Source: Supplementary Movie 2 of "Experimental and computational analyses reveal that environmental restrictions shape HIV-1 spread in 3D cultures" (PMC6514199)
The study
The authors embed primary human CD4 T cells, infected or not with HIV-1, in collagen gels of different density, and combine virus measurements, live imaging and mathematical models to ask how a 3D environment affects virus spread.

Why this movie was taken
It is part of the single-cell motility analysis. It shows mock-infected (uninfected) human CD4 T cells in loose collagen (bovine collagen I, 1.6 mg/ml); a companion movie shows uninfected cells in dense collagen. The cells were stained with a PKH dye, but the view is a single bright-field panel, wide-field with a 10x objective, at 37 °C. It is one 2D plane of a 3D gel. Coloured lines are computed tracks of individual cells; what the line colours mean is not stated. One frame every 30 s for 25 min (51 frames); printed clock, read as min:s, runs from 00:00 to 25:00. Scale bar 50 µm.

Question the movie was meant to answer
How do uninfected CD4 T cells behave in loose collagen, in terms of speed, pauses and shape of their paths?

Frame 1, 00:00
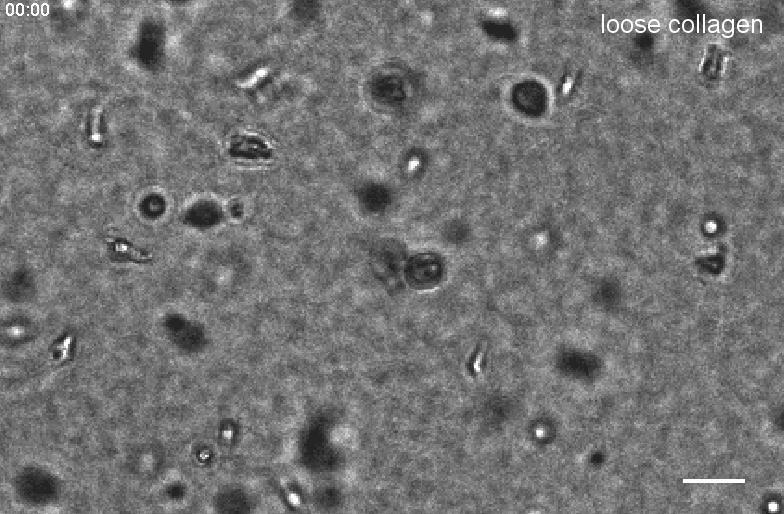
Human CD4 T cells, uninfected, sit at many depths in a gel of collagen I fibrils, a simplified stand-in for tissue interstitium. In other 3D work, T cells in such a matrix crawl in an amoeboid way: actin polymerisation pushes a leading edge into pores, myosin II contracts the rear and squeezes the stiff nucleus through, and a tail, the uropod, trails behind. They need little integrin adhesion or collagen digestion, so pore size and fibril layout should strongly affect speed, pausing and turning. The loose gel probably leaves gaps that a T cell can pass with modest deformation. These cells give the virus-free baseline for motility in this matrix.

At the start, the population is already mixed in shape. Several cells are elongated, about 20–35 µm long; one in the close-up has a thick body tapering to a thin process, as expected of a polarised, possibly migrating cell, though a still frame cannot show which end leads. Others are round, and could be resting, pausing, dying or seen end-on. The dark blurs are probably cells or clusters above or below focus, so their shape says little. The elongated cells point in varied directions, giving no sign of a shared guidance cue. No tracks are drawn yet, so motility remains untested.

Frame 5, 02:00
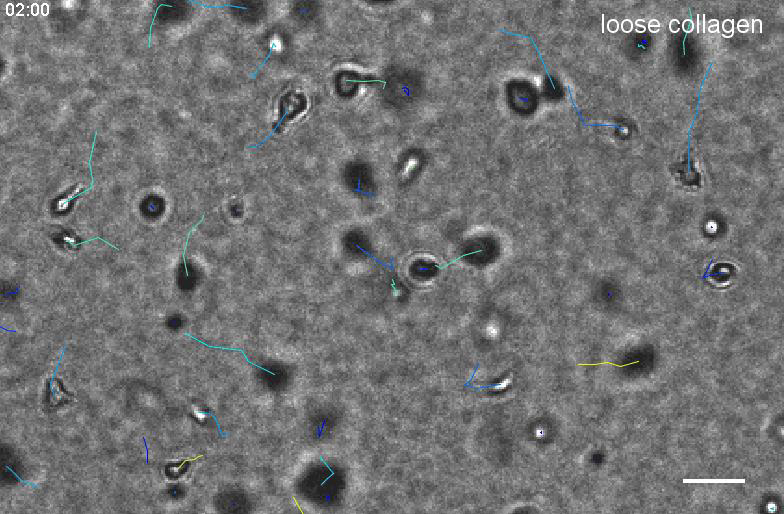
Many of the uninfected T cells are already crawling, while a subset stays put, so motility differs sharply between cells sharing this loose gel. The fastest cover about 80–95 µm in two minutes by the printed bar and clock. That is over 40 µm/min, whereas an earlier study of CD4 T cells in 3D collagen found steps averaging about 7 µm/min with peaks near 20 (PMC2276041), so I treat the absolute scale cautiously. Several round cells barely shift; in that study only 20–50% of the population migrated spontaneously, so they may simply be resting, though some could be non-viable.

The movers change shape as they travel: one narrows into a broad front with a tapering rear, and another trails a tail opposite its direction of travel, fitting amoeboid crawling with a uropod. Some hold a course; others turn sharply, and one at the left slows before veering, perhaps as its front probes for a new pore. Headings still differ, arguing against a shared cue.

Near the centre, two cells emerge from beside or behind a nearly stationary round cell and go opposite ways, more likely after overlapping at different depths than by division.

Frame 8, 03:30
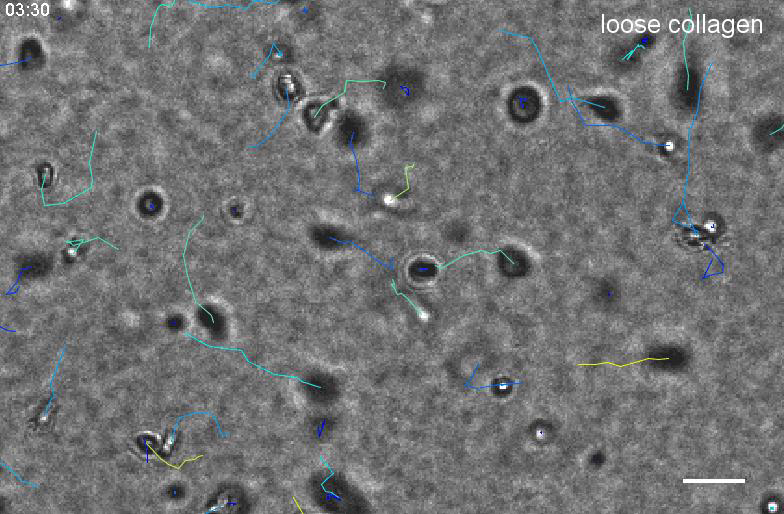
Individual T cells now switch between stopping and going, so movers and non-movers are not entirely fixed classes. Beside the central round cell, a small cell hardly advances until 02:30, then stretches into a slender body and travels about 25–30 µm in the next minute. A nearby elongated cell swings its axis, then sets off after 02:30. In contrast, a cell lower in the field loses its elongated shape, rounds up and backtracks slightly. Such coupling of shape and speed fits actomyosin polarity being built or lost, though rounding could partly reflect tilting into depth.

Another cell at the left makes a near right-angle turn, probably finding an easier pore. Many movers now cover roughly 15–30 µm/min by the printed scale.

At the right, two movers converge on a stationary round cell; contact or overlap in depth is unclear, and track identities there are less secure. The central round cell is unchanged after its neighbours left, which supports overlap rather than division.

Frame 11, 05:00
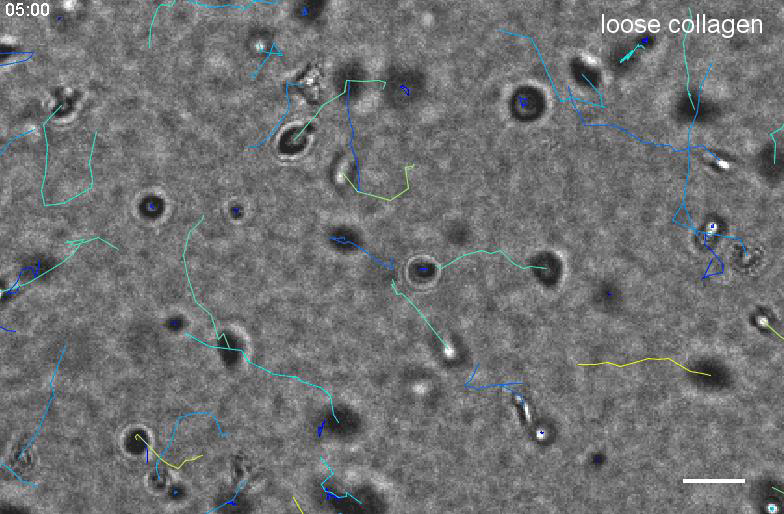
The T cells keep alternating runs with brief pauses, and re-polarising often precedes a new run. The lower cell that had rounded and backtracked stretches out again by 05:00, now heading toward a stationary round cell, so its rounding was reversible rather than a sign of death. At the right, a small cell stalls until 04:00 while its outline changes, then elongates and covers about 40–45 µm in the next minute. The actin front is probably testing pores before one wins.

Some turns are reversals: near the centre one cell retraces part of its path, and another bends its body as it completes a U-turn. A third cell holds its course.

Shape is an imperfect guide to speed: the U-turning cell at the left looks round at 04:00 yet keeps advancing, perhaps tilted in depth.

Of the two movers beside the round cell at the right, one separates by 04:00 and the other apparently lingers, fitting brief contact or overlap, though their identities could be swapped.

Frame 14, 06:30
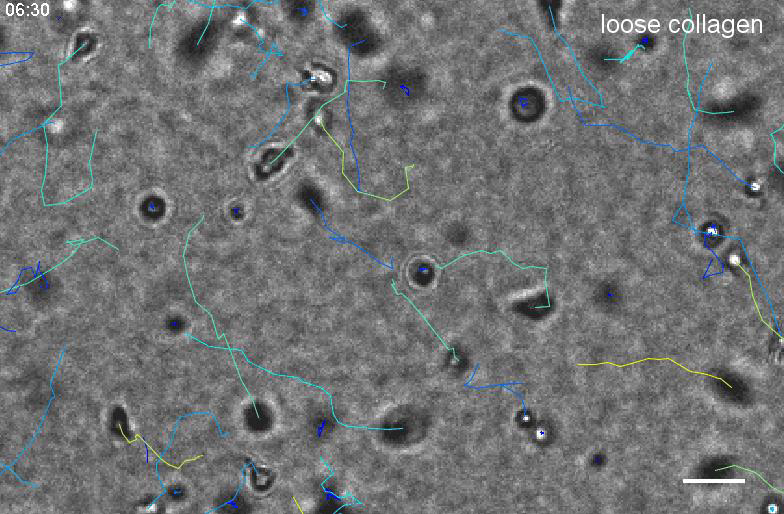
The uninfected T cells still alternate runs and pauses, and stretching tends to go with acceleration, rounding with slowing. In the close-up, one cell turns and lengthens while advancing only about 8 µm by 05:30, covers roughly 30 µm in the next half minute, then slows. Its neighbour heads the same way more steeply and slows step by step, becoming round by 06:30. The lower cell that had re-stretched rounds up again beside a stationary cell; I cannot tell contact from overlap in depth. These shifts fit actomyosin polarity being repeatedly built and partly lost.

Right of centre, a cell makes two sharp turns, its body reorienting as it goes, probably as competing fronts find open pores. Another cell, having run from the central round cell, nearly stalls.

At the right, two cells pass close by in opposite directions and both keep moving, so crowding did not visibly stop either. The round non-movers remain in place, supporting a persistent, possibly resting or non-viable subset.

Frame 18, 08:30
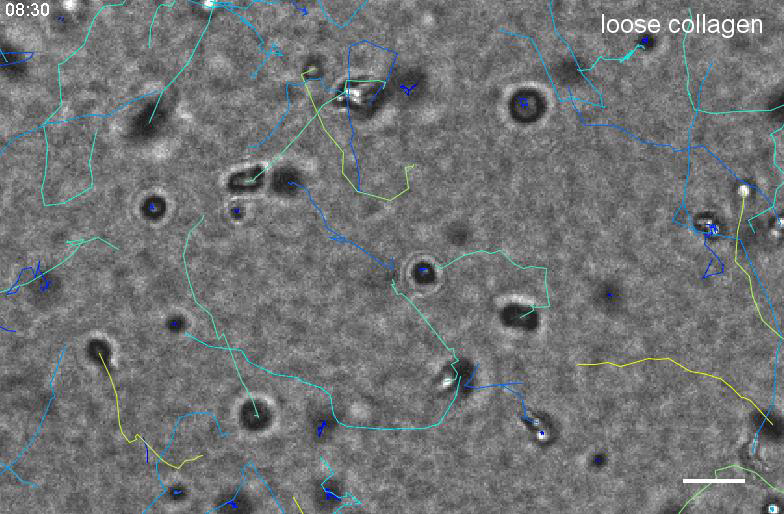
The uninfected T cells are now showing that a pause need not end polarity for good. Right of centre, the cell that had made two sharp turns rounds up and holds its place from about 07:30 to 08:00, then stretches out and edges off by 08:30, probably as its actomyosin front re-forms. In the close-up, one cell slows and shortens, then re-extends along a new axis; its neighbour stops alongside, but in a different focus, so contact is unproven. A former long-distance runner lower down has stayed round throughout, so a non-mover may be a paused migrator.

Other cells run with little interruption: one at lower left holds roughly 30 µm/min by the printed bar after 07:00, though it looks rounder by 08:30. A lower cell curves almost 90° and reaches the one that had nearly stalled.

Above the close-up pair, two cells meet around 07:30 and separate by 08:00, suggesting any contact was brief, although their identities could be swapped.

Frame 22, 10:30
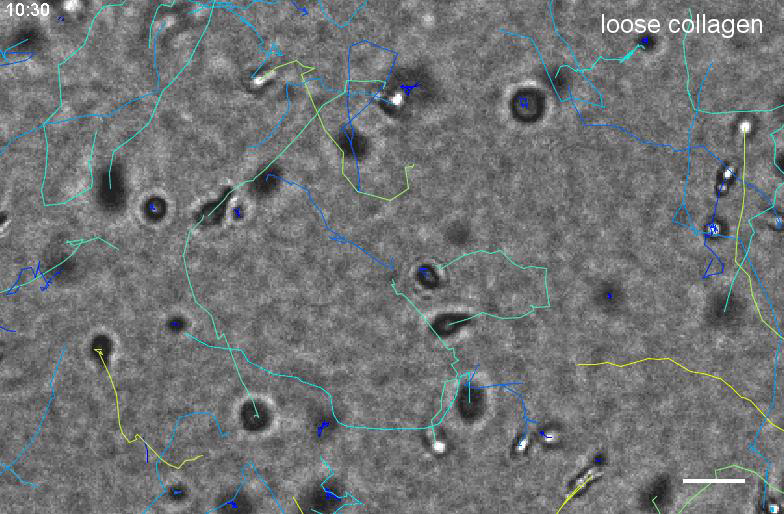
The uninfected T cells now show that close encounters are mostly temporary. In the close-up pair, one cell advances about 20 µm in the first half minute, nearly stalls and rounds up by 09:30, then stretches out a tail and crawls on past a small stationary body. Its neighbour, stopped earlier, creeps after it but falls behind. At the right, an elongated cell draws away from the round non-mover, so any adhesion was weak or they merely overlapped in depth. Two cells lower centre also part, but their identities could be swapped.

Pauses end and begin cell by cell. The cell right of centre that had re-extended now sustains about 30 µm/min by the printed bar, with a tapered rear. Conversely, the lower-left runner that had rounded stalls, probably as its front lost dominance.

The central round cell, previously unchanged, becomes oval with little displacement, perhaps early polarisation or tilting, so it may not be inert.

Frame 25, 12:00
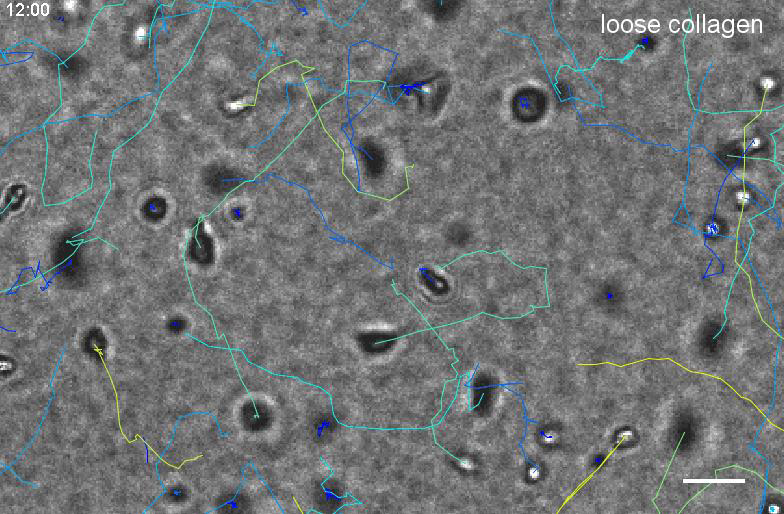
The uninfected T cells now show several stages of re-polarising side by side. The central round cell has stretched from oval into a slanted, elongated body while barely leaving its place, which strengthens the idea of early polarisation, although it has not yet started to crawl. The stalled lower-left runner briefly lengthens near 11:30, then shortens again almost on the spot, probably a front that failed to win.

In the close-up, the tailed cell broadens its front, swings its rear round and turns downward, close to the start of another cell's earlier path. A shared easy gap is possible, but coincidence is equally likely. Its neighbour, which had crept behind, picks up speed on a different heading, so it was not following.

Right of centre, the runner still averages nearly 40 µm/min by the printed bar, trailing a tail that shortens by 12:00. At lower right, an elongated cell passes a stationary body, then stalls and rounds up.

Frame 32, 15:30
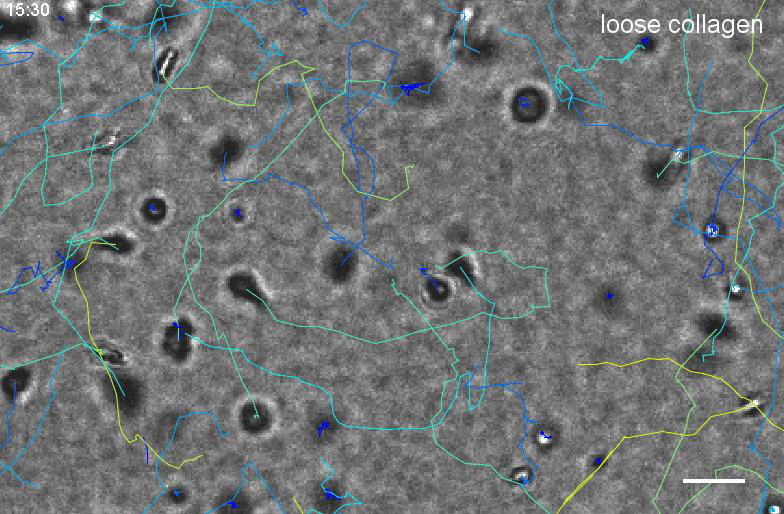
Several stalled T cells now return to migration, confirming that pauses of minutes can be reversible. The lower-left runner, halted since about 08:30, elongates after 12:00 and resumes almost exactly along its earlier heading before turning sharply beside a near-stationary cell. It probably kept its front–rear axis, or the same open path, through the stall. On the way, it passes a cell travelling oppositely, and neither stops on meeting. That other cell then slows along part of the runner's old route; a shared gap in the collagen is possible, but their depths are unresolved. The lower-right cell also re-stretches and resumes its run, averaging roughly 30 µm/min by the printed bar after 12:30.

The tailed cell in the close-up reaches a small stationary body by 14:00, loses its tail and slows to just under 20 µm/min as it squeezes along it. The body, steady until then, begins to shift as the cell passes, so this pair probably touches, directly or through the fibrils between them.

The central cell rounds up about 20 µm from its starting place, having drawn its rear up behind its front, so its earlier stretching produced a slow step. Meanwhile, the runner right of centre crosses toward the left at about 30 µm/min, its rear still tapered, consistent with stable front–rear polarity.

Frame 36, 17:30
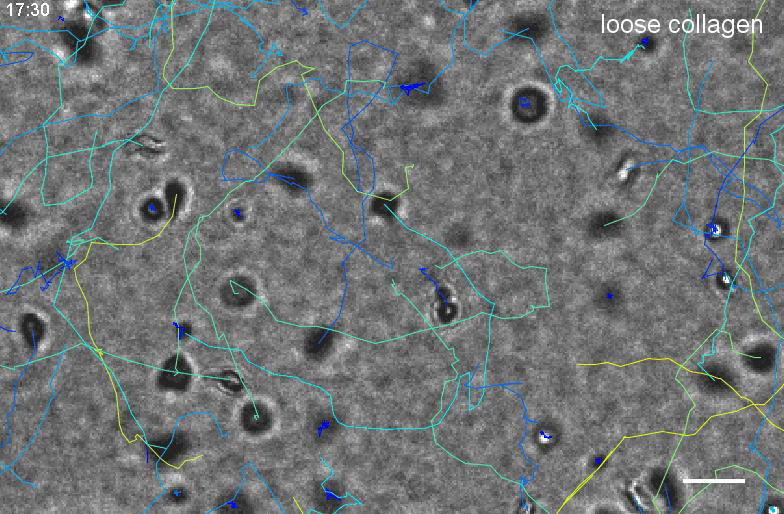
The uninfected T cells continue to trade runs for pauses, and polarity proves less stable than I suggested. The tapered runner that crossed from right of centre loses its tail by 16:00, rounds up and drifts back slightly, probably as its dominant front collapsed. Nearby, a nearly still cell sets off after 16:00 and speeds up, covering about 65–70 µm in the next 1.5 minutes.

The tailed cell in the close-up clears the small body and crawls about 25–30 µm on, then stalls after 16:30, so contact did not hold it. The body is left about 7 µm from where it had stayed until 13:30, while other fixed cells have not shifted alike, so the passing cell probably pushed or dragged it, directly or by deforming the collagen. A thin cell then crosses the tailed cell at nearly 50 µm/min without stopping, more easily explained by different depths.

The lower-left runner bends around a stationary round cell, possibly steered by it or by collagen; no displacement of that neighbour is visible.

The central cell elongates again and its leading end creeps roughly 18 µm, a second slow step in the same general direction.

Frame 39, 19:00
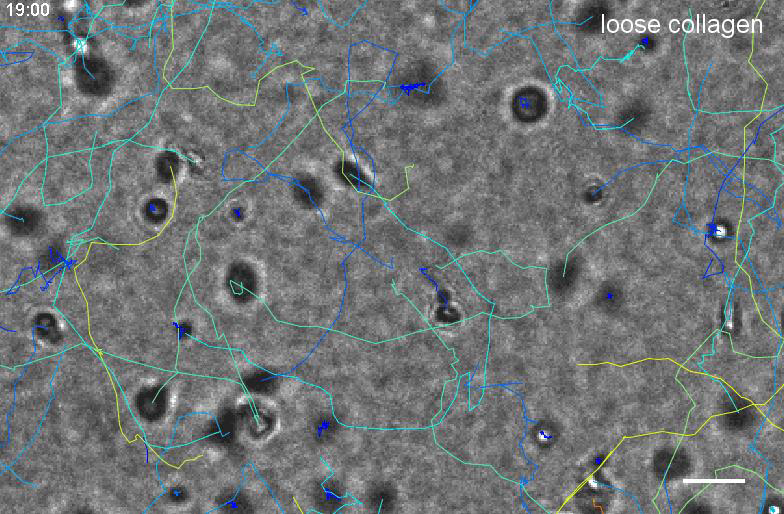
The uninfected T cells still restart and change direction independently. In the close-up, the formerly tailed cell breaks its latest stall: it stretches diagonally, turns off its old line and crawls 25–30 µm in 1.5 minutes, so any pull from the small body it met earlier was not lasting. The cell that had set off after 16:00 keeps a long body along a smooth curve at roughly 35 µm/min, as expected of stable front–rear polarity. Above centre, another cell holds still until 18:00, then elongates and covers about 35 µm in a minute.

The thin cell turns sharply and lies over a stalled round cell by 19:00, while two other movers arrive beside it. Attraction is possible, but their differing focus favours chance overlap in depth.

The lower-left runner leaves its stationary neighbour, then slows as another thin cell crosses it. The central cell's creep has not become a sustained run: it stays bent almost on the spot. The collapsed runner has also not restarted, though it is oval by 19:00.

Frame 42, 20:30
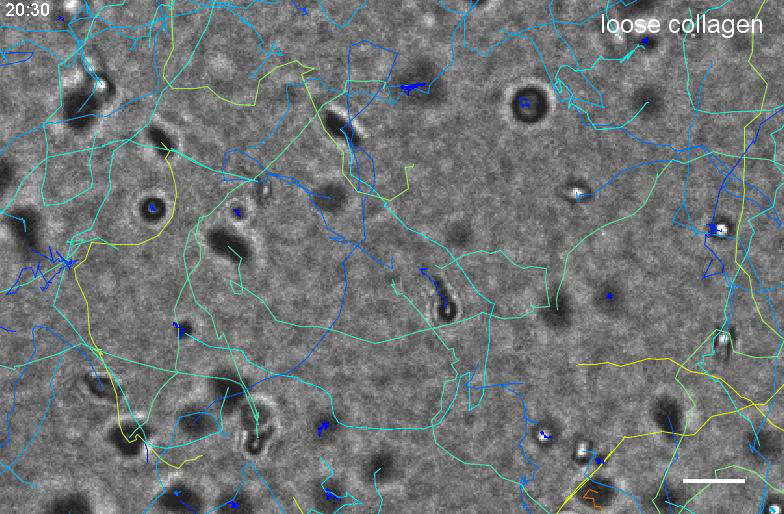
The uninfected T cells add another recovery: the runner that collapsed at 16:00 is migrating again after roughly three minutes without sustained progress. It creeps away first, then stretches and turns by 20:30, some 30 µm from its stopping place. It leaves on a new heading, suggesting its front was rebuilt rather than preserved. At the left, a rounded cell elongates by 19:30 and averages about 40 µm/min by the printed bar, its outline altering as it travels, perhaps partly from tilting.

The cluster around the stalled round cell is breaking up. The smoothly curving runner passes on at nearly 40 µm/min, and another mover departs upward, which further weakens the case for attraction. Overlap hides whether the remaining curled body is the round cell, the thin cell or both.

Momentum also fades: a lower-left cell slows step by step. The lower-left runner lengthens but only creeps, while the thin cell that crossed it moves off quickly. The central cell straightens almost on the spot, so elongation alone does not produce migration.

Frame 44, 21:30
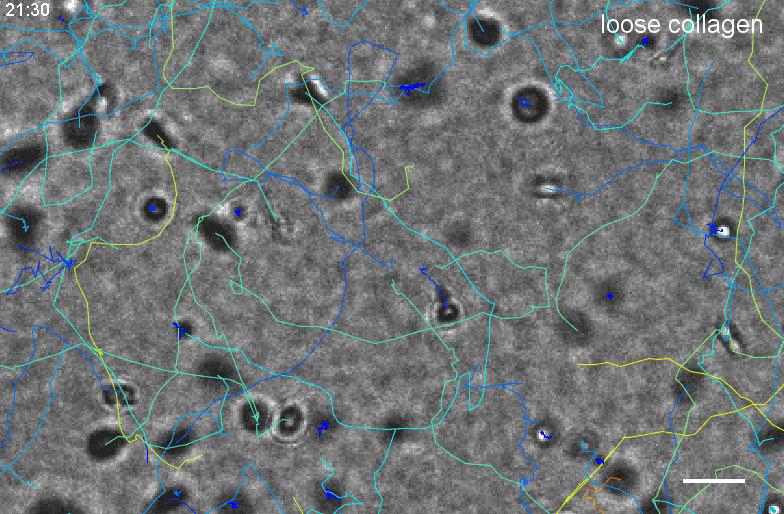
The uninfected T cells now resolve the overlap at the lower-left cluster: the curled body separates into two cells. The round one is exactly where it was before, while the thin one slides out from beside it and ends, shortened and still curled, about 27 µm away by the printed bar. The thin cell, a fast runner before, had lingered over or against the round one for roughly two and a half minutes, so brief weak contact is possible, as is a pause at another depth.

Polarised shape and speed remain only loosely linked. The runner that bent around its stationary neighbour lengthens almost on the spot, and the central cell retracts most of its straight process without travelling. The recovered runner gains only about 12 µm, so its new front yields slow progress so far. The smoothly curving runner slows to roughly 23 µm/min, yet stays elongated.

Others move briskly: one above centre turns back toward upper left at about 37 µm/min, and the thin cell that crossed the lower-left runner bends downward at a similar pace. A lower-right cell fades as it advances, probably climbing or sinking through the gel, so the 2D tracks likely underestimate some speeds.

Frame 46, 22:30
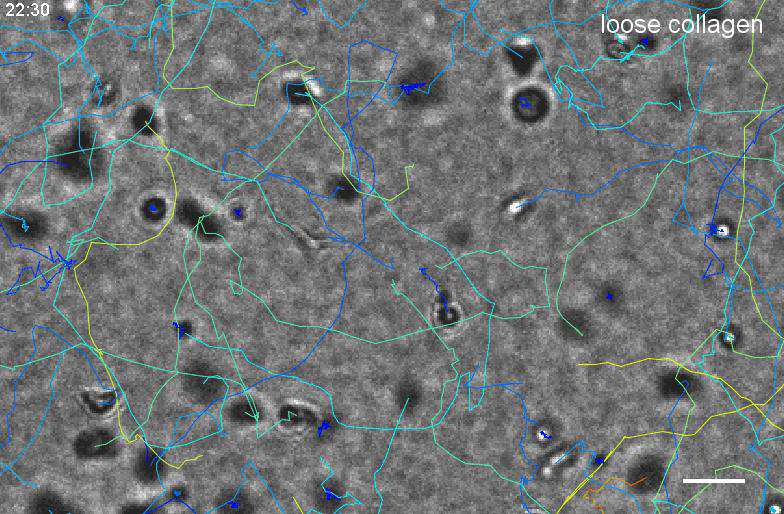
The uninfected T cells now show how long a reversible pause can be. The lower-left pair separates further, to about 43 µm, and its round member has elongated and edged off. This is the former long-distance runner that rounded up by 06:30 and held its place for about 15 minutes, so it was paused rather than inert. It restarts soon after the thin cell leaves it; a trigger by contact is possible, but one case could be coincidence.

Polarity is also remodelled within a minute. In the close-up, the recovered runner shortens by 22:00, then stretches again along its heading by 22:30 while advancing only about 15 µm, so losing length need not mean losing direction. Above it, the lower-left runner creeps a similar distance and rounds up, probably as its front weakens.

At far left, a mover averages roughly 40 µm/min by the printed bar and converges with another cell into one blurred shape; the blur hides whether they touch. Near the top, a mover of similar speed tapers toward a large round cell, which does not shift.

At lower right, a faint cell sharpens into a slender body as it moves about 25 µm, probably partly by entering the focal plane, another sign that 2D tracks miss some motion.

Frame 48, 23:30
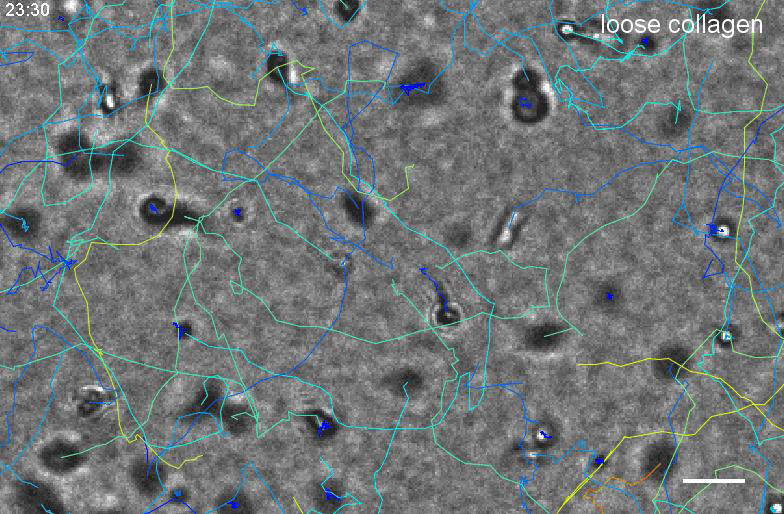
The uninfected T cells still meet and part without lasting attachment. The blurred shape at far left resolves into two cells about 38 µm apart, so that convergence was brief contact or overlap in depth. Two new encounters remain open: the tapering cell near the top now abuts the large round cell, and the elongated cell in the close-up reaches another round cell, its tail still behind. Neither round cell moves, so no push or pull is evident.

Polarity keeps being rebuilt. At top right a cell draws out into a long body as it leaves a near-stationary one, while right of centre a runner turns sharply and stretches along its new heading, probably after a competing front won. At lower left, a cell covers roughly 28 µm but ends rounder. The central cell appears to re-extend its thin process without travelling, again showing protrusion uncoupled from migration.

The slender cell in the close-up lengthens by 23:00, then nearly vanishes, more likely leaving focus or tilting than dying.

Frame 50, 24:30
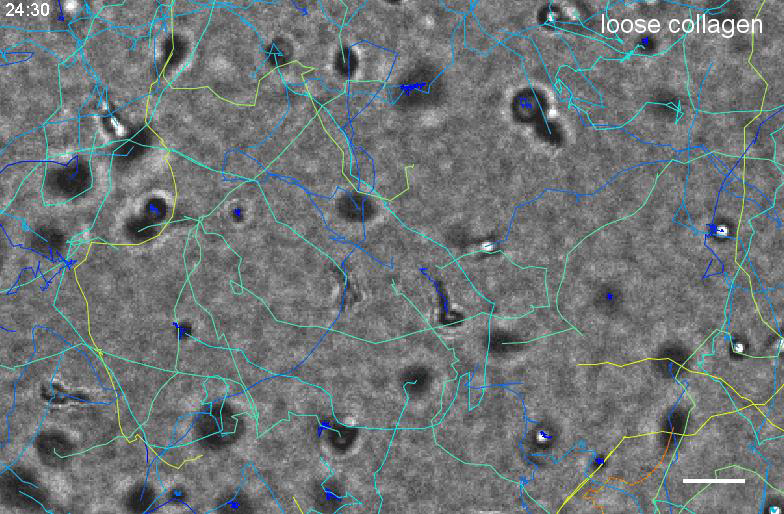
The uninfected T cells resolve both open encounters by passing their round neighbours. Near the top, the moving cell merges with the large round cell's outline at 24:00 and emerges on the far side by 24:30, roughly 45 µm away from its start by the printed bar. In the close-up, the elongated cell also comes out beyond its round neighbour, having trailed its tail behind. Neither round cell visibly shifts, so the movers probably passed above or below, or slid around them with little adhesion.

The slender cell that nearly vanished reappears faintly about 20 µm further on, supporting focus loss over death.

Front–rear polarity still reforms quickly: a cell right of centre shortens at 24:00, then stretches along a new, leftward heading. At far left, a long-paused cell sets off, mostly after 24:00, covering about 25 µm. At lower left, the cell that had ended rounder loses speed and gains only about 12 µm, while its neighbour, nearly still before, draws out a long body and advances about 30 µm. The former long-stalled round cell and another nearby converge into one blurred shape, leaving contact unresolved.

